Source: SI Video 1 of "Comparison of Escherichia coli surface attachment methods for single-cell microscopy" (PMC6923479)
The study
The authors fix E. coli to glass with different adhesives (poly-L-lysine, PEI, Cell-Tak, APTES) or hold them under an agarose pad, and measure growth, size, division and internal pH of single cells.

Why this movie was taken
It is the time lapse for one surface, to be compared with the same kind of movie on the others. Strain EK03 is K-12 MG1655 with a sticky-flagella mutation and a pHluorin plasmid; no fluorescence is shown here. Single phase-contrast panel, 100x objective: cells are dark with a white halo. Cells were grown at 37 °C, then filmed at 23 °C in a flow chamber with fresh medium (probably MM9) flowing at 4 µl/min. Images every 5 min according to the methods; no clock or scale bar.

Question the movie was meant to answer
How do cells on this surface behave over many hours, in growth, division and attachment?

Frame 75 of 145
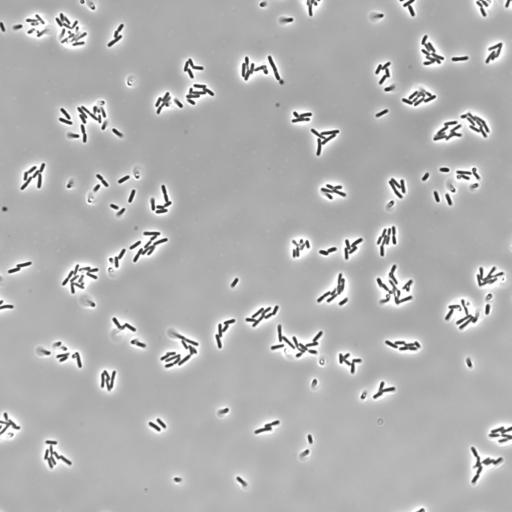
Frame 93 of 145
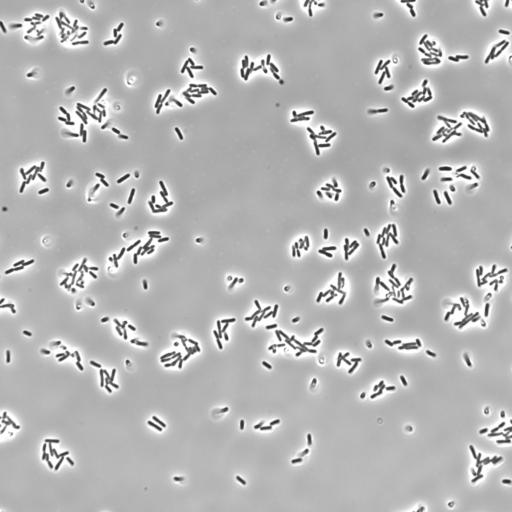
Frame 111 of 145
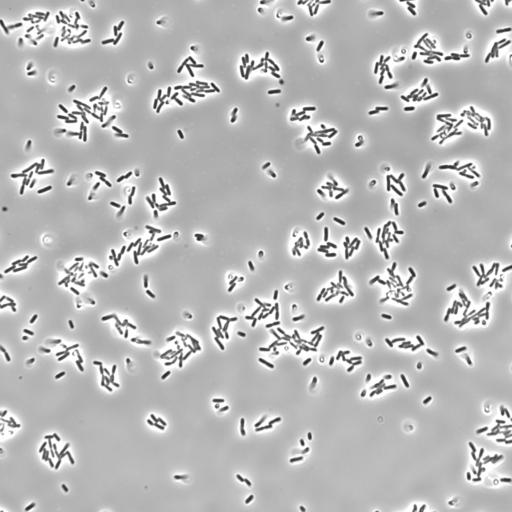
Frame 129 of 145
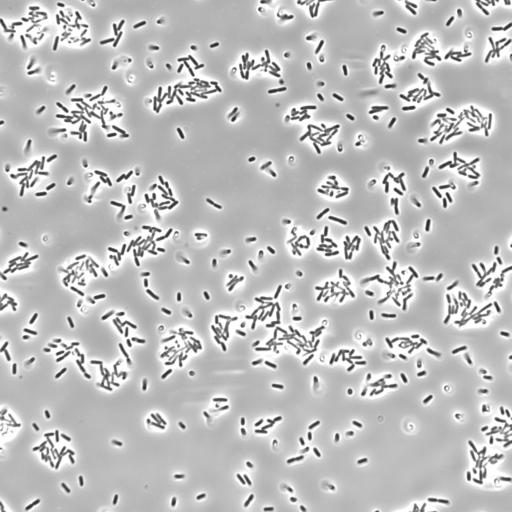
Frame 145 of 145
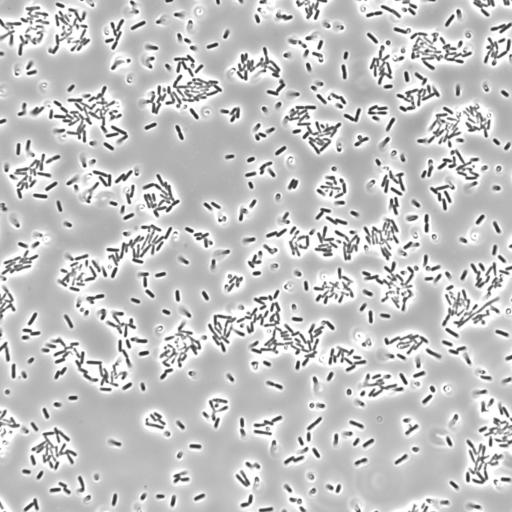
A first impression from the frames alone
Pale swirls and blurred discs may be cells spinning on a single sticky flagellum. The frames show pale bodies that are sometimes not simple defocused dots. Some are wide blurred discs, others are commas or curls. The notes read such bodies as tilted cells, standing cells or ghosts. Established knowledge: sticky flagellin is used to tether cells by one flagellum, and a working motor then rotates the cell body. Streaks near frames 128-129 suggest that fast motion smears during the exposure, so a spinning cell could look like a pale disc or curl. Inference: some pale bodies may be rotating tethered cells, which would be alive and energised, not dead or simply upright. Whether this strain's motors work here is not known from the movie, and defocus rings of an upright rod are a real alternative.

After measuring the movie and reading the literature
Pale swirls look like upright growing cells
Twelve pale curls and rings followed in this E. coli movie kept their orientation between images for 50 to 240 minutes instead of turning at random, and in six of them the shape faded slowly and then snapped back, as expected of cells standing on one end that grow and divide.

Tests that would decide this directly, fast imaging, a z-stack and a motor-off strain, cannot be run on these files. Within that limit the spinning reading is not supported.

The pale discs, commas and curls are real at all three cited places. Exposure is 100 ms, one image per 5 min. A tethered cell turning a few times per second should show a random azimuth in each frame. In 12 of 12 bodies, 382 of 382 transitions stayed within 10 degrees over episodes of 50 to 240 min; the same patches with randomised azimuth fell to chance. A wider scan found 0 repeatedly changing sites here and 60 in APTES, where mostly flat, weakly held cells swing between frames. That control shows that the method detects reorientation; it says nothing about what drives it, and 86 of 12,502 transitions in the main movie did change.

In 6 of 12 bodies the shape also cycled: a compact dark dot or short rod fades into a ring or curl, then snaps back within one frame. Four bodies, five resets, show it in grey value; two only by eye. One interval is complete, 180 min at (127,80); six others counted from first appearance are 130 to 205 min. The paper lists 210 min for population doubling. A rod held by one pole, growing out of focus and losing its upper daughter, explains this. Division and departure of the daughter are inferred, not seen.

Against this reading: 6 of 12 bodies gave no scored reset; (411,433) faded for about 245 min without one; (475,238) was pale from its first frame. Many arcs share a left-hand position, so spinning at 10 Hz or more seen through a fixed aberration is not excluded. An earlier, looser scan was full of changing sites, partly dust.

Other movies: pale bodies by eye in 3 of 4, not under the gel pad, without a clean count. Frame counts show that this movie is very probably PLL in-chamber, not APTES.

The source paper scores flatness (Fig 4) and growth (Fig 1); I found no mention of swirls or upright cycling in the passages read, and Figs 2 and 3 were not opened. The nearest known result is the baby machine, where bound cells shed daughters into flow. What is left as new is a small single-cell case of that principle. The six resetting bodies are best read as living cells; for the other six this was not tested.

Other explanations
1. Spinning below about 10 Hz (0.03). Needs random phase in 100 ms exposures 5 min apart. Against: 382 of 382 transitions keep azimuth; the scan finds reorientation in APTES.
2. Spinning at 10 Hz or more, or near-axial spinning of an upright cell (0.06). A fixed aberration could give a fixed lopsided disc, and shared left-hand arcs fit this. Against: angular contrast and compact dark dots at cycle start. Not excluded.
3. Dead cells or ghosts (0.02). Against for the 6 resetting bodies; not tested for the other 6.
4. Wash-off and replacement at the same spot (0.03). Against: 7 single-frame events in 6 bodies at nearly one place. Not excluded for any single event.
5. Whole-field defocus (below 0.01). Flat cells stay sharp in the same frames.

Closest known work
Nearest: PMC4373376 (opened), Helmstetter baby machine: bound E. coli release one newborn daughter into flow. What is left as new: single bodies on poly-lysine glass showing a defocus cycle, in 6 of 12 followed.
PMC11263347 (opened): dividing E. coli under flow attach asymmetrically by the old pole; in-plane displacements, no upright cells in passages read.
PMC13748617 (opened): vertical E. coli on glutaraldehyde glass for AFM; no upright division cycle in passages read.
PMC6079164 (not opened, search result): tethered-cell assay.

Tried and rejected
Blob counter: also marks cluster halos. First reorientation scan: 1,303 of 22,771 transitions below 0.7 with many repeated sites, including near-empty glass with dust; it went against a still field and was replaced by a contrast-limited scan. Ring-radius series did not follow the cycle; minimum grey value did. Pole-to-centroid azimuths too scattered. In my first version the interval range left out the 130 min first stretch at (127,80); it is now included.

